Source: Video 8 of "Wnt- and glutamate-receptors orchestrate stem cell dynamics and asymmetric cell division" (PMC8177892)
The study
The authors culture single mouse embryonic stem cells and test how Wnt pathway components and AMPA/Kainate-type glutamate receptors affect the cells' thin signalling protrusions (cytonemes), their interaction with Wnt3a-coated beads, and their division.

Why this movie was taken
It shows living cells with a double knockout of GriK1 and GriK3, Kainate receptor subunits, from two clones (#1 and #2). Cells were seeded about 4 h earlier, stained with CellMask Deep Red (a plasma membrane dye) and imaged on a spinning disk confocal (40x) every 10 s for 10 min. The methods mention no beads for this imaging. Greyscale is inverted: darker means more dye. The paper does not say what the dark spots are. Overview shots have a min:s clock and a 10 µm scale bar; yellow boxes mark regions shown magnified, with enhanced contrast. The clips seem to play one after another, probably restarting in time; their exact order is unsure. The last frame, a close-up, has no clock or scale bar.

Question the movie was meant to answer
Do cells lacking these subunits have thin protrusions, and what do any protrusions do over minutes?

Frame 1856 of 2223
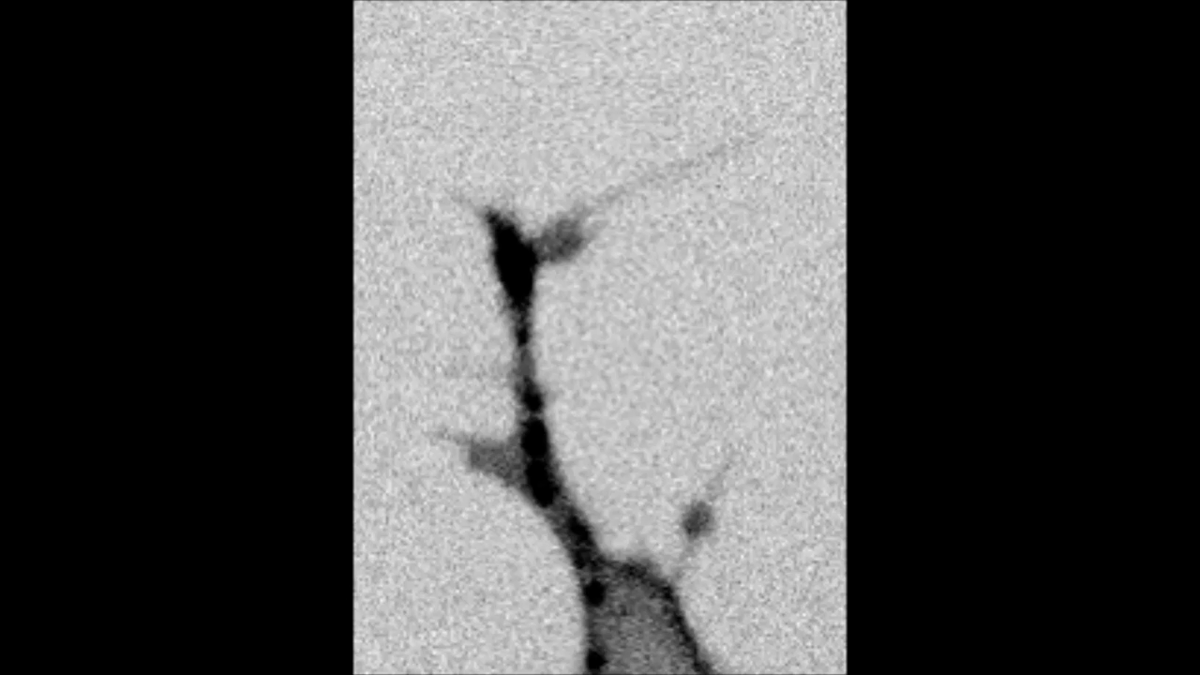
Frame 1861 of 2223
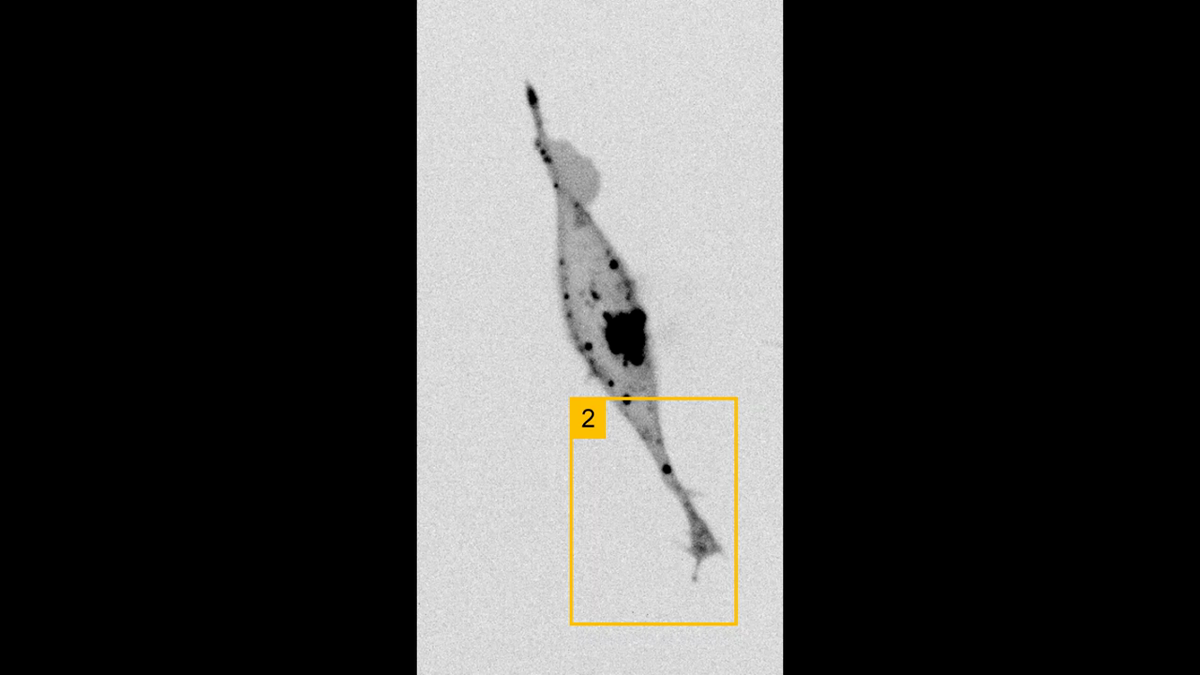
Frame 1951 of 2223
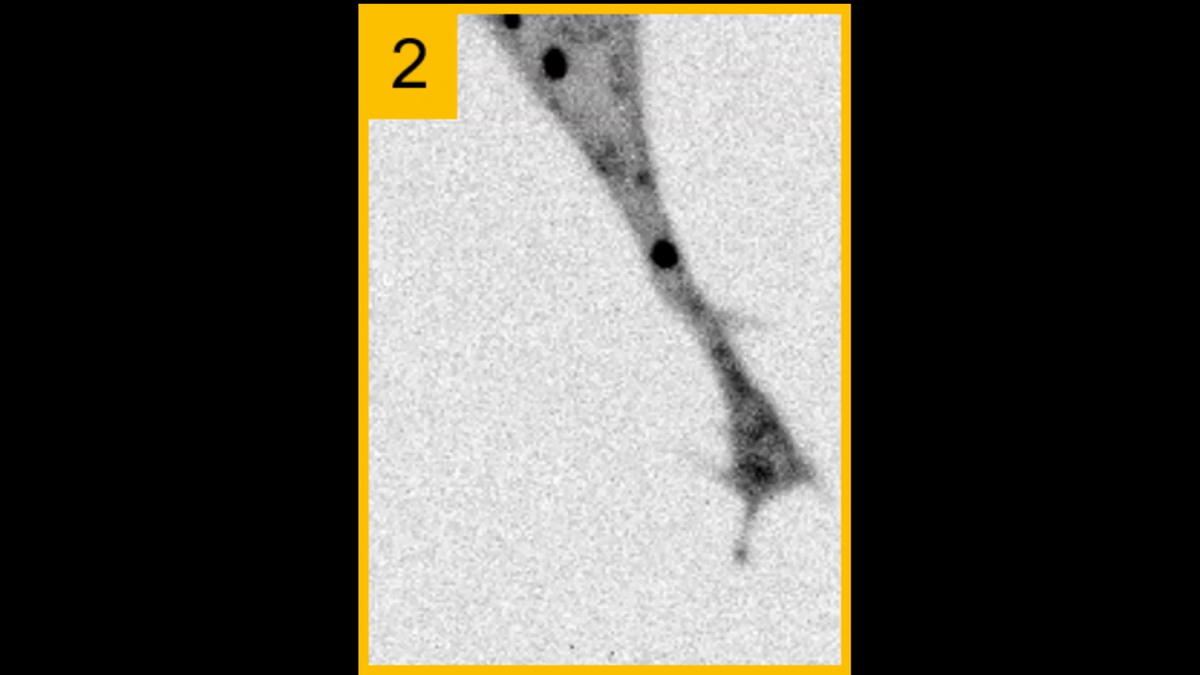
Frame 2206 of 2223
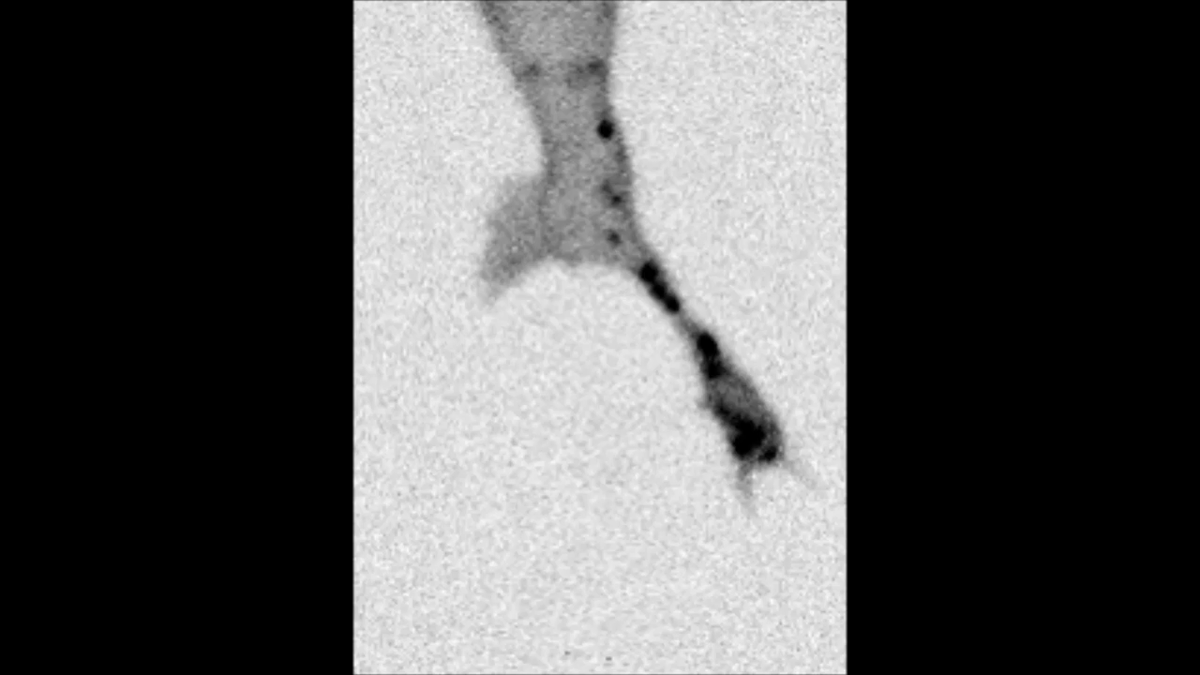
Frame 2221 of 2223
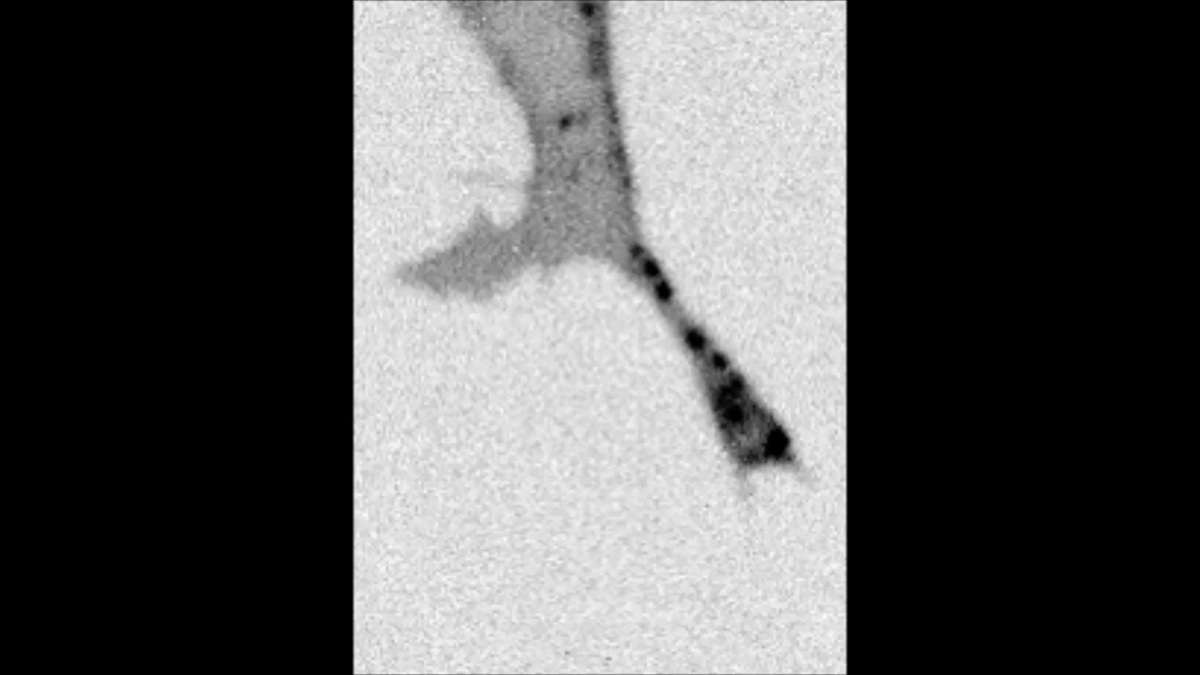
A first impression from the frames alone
A spread, spot-poor fan turns into a narrow, spot-packed tip within minutes. Seen: the clone #2 fan starts broad and mottled with only small specks, while its large spot sits at the neck (1951). Spots then appear along the shaft (2046, 2104), and by 2206-2221 the fan is slimmer and filled with dark spots, although its reach changes little. The clone #1 fan follows a similar course, from spiked and veiled (530) to a dark column (763, 786). Inference: the organelle-packed tails present at the start of both movies may be a later stage of a fan's life, not a separate kind of process. Filling may mark the switch from exploring to stable anchoring, or spots may simply crowd as the sheet collapses around them. Neither the background nor the earlier notes proposes this sequence across processes.

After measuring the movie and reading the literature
A spread cell tip narrows and darkens
In one mouse stem cell a spread tip shrinks over ten minutes while its dye-filled spots become darker; shrinkage explains only part of this, and of seven cell ends that shrank, four became spot-rich and three did not.

At the lower end of the clone #2 cell, a triangular, faintly speckled sheet becomes a slim, dark tip over about ten minutes. The opening frames are a frozen still, but the live sequence is continuous and the change is gradual. Core area falls from 25 to 16 square micrometres, width from 4.7 to 3.3 micrometres, and the tip withdraws about 2 micrometres. The first reader's description is largely right, but the fan always held specks and its tip does retreat. The clone #1 fan is only a loose parallel, because its dark column was present early.

Are spots delivered, or crowded together? The evidence is split. In the close-up, dye within 7 micrometres of the tip stays at 1.02 of its start while area falls to 0.84, speck number is unchanged, and squeezing the early pixels explains most of the darkening except the brightest spots. In the overview the same squeeze falls well short: 141 predicted against 1075 observed, with dye up by 14% raw or 34% after correction for fading. It falls short in three of four darkening ends. So shrinkage contributes, but dye must also gather into spots through merging, uptake or modest entry. Cells were imaged straight after staining, and diffuse dye falls in all eight cells measured, which uptake or bleaching would both give. By eye, one spot track runs back from the fan while neck spots move outward.

This is not a general stage in a fan's life. Of seven shrinking ends, counting this one, four darkened and three did not. One repeat is clear, in Lrp5/6dKO clone #2, although the times printed on that cell's published inset do not match its movie clock. Across fourteen ends, narrowing and darkening are uncorrelated. A packed tip in clone #2 later sends out a spot-poor sheet, and a sheet in clone #1 comes and goes. Anchoring was not tested, and the tip here is retreating. A repeat in another genotype gives no reason to tie the effect to this knockout.

The paper's searched text, Figures 1 and 6, the two supplements showing these cells, and the reporting form do not describe it. The nearest opened work is growth cone collapse, where a spread tip condenses within minutes, and membrane retrieval at folding growth cone edges. I judge this a new instance of a familiar process, with cause and spot identity untested.

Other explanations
1. Delivery from the soma as main cause (about 13%). For: neck spots drift outward, shaft spot signal 350 to 572, overview dye x1.14 to x1.34. Against: close-up tip dye flat, speck count flat, one track runs backward.
2. Surface dye taken into endosomes as main cause (about 10%). For: imaging immediately after staining; diffuse signal falls in 8 of 8 cells; Lrp5/6dKO #2 upper end darkens 0 to 0.18 while widening. Against: absolute dark signal at ends falls in 4 of 8 cells, and dark signal in the mid-cell falls in 8 of 8, as bleaching would also give.
3. Focus or height change alone (about 4%): cannot be excluded without z.
4. One-way stage or switch to stable anchoring (about 1% as a general rule). Against: the tip retracts 2.2 um and keeps spikes; a packed clone #2 tip sprouts a spot-poor sheet; clone #1 lower end reverses, area 22.6-41.5-25.2, dark fraction 0.39-0.26-0.37; 3 of 7 shrinking ends do not pack. Anchoring itself was not tested.

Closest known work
Nearest: PMC3705140 (passages opened), growth cone collapse in NG108-15 cells: a spread tip shrinks or folds within minutes and its contents condense in a bulb-like tip. Same: condensation to a narrow packed end. Differs: neuronal line, actin/microtubule labels, no dye spots.
PMC3337222 (passages opened): lipophilic dye enters vesicles where neuronal growth cone margins and filopodia fold. Same: membrane dye concentrating in spots during remodelling. Differs: neurons, focal pulse label, seconds.
PMC7132109 (passages opened): same group's ESC cytonemes; large ones contain actin and tubulin. No spot packing in the passages read.
PMC5699187 (listing only, a check, not opened): CellMask among dyes in vesicle-uptake studies.
Left as new: only the setting, embryonic stem cell large protrusions seen with a membrane dye.

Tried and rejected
Pure crowding, my first reading: the overview squeeze test failed in 3 of 4 darkening ends, so it was cut to a share. Fixed fan box: the moving tip crosses its edge, so a tip-anchored window was used. Single spot threshold: results run x1.2 to x5. Overview attempts in checks had wrong column limits or an empty shaft region and were not used. Narrowing predicts darkening: no correlation over 14 ends. Display gain: close-up body signal nearly steady. Could not be run: z-stack, organelle markers, drug tests, raw unsaturated images.

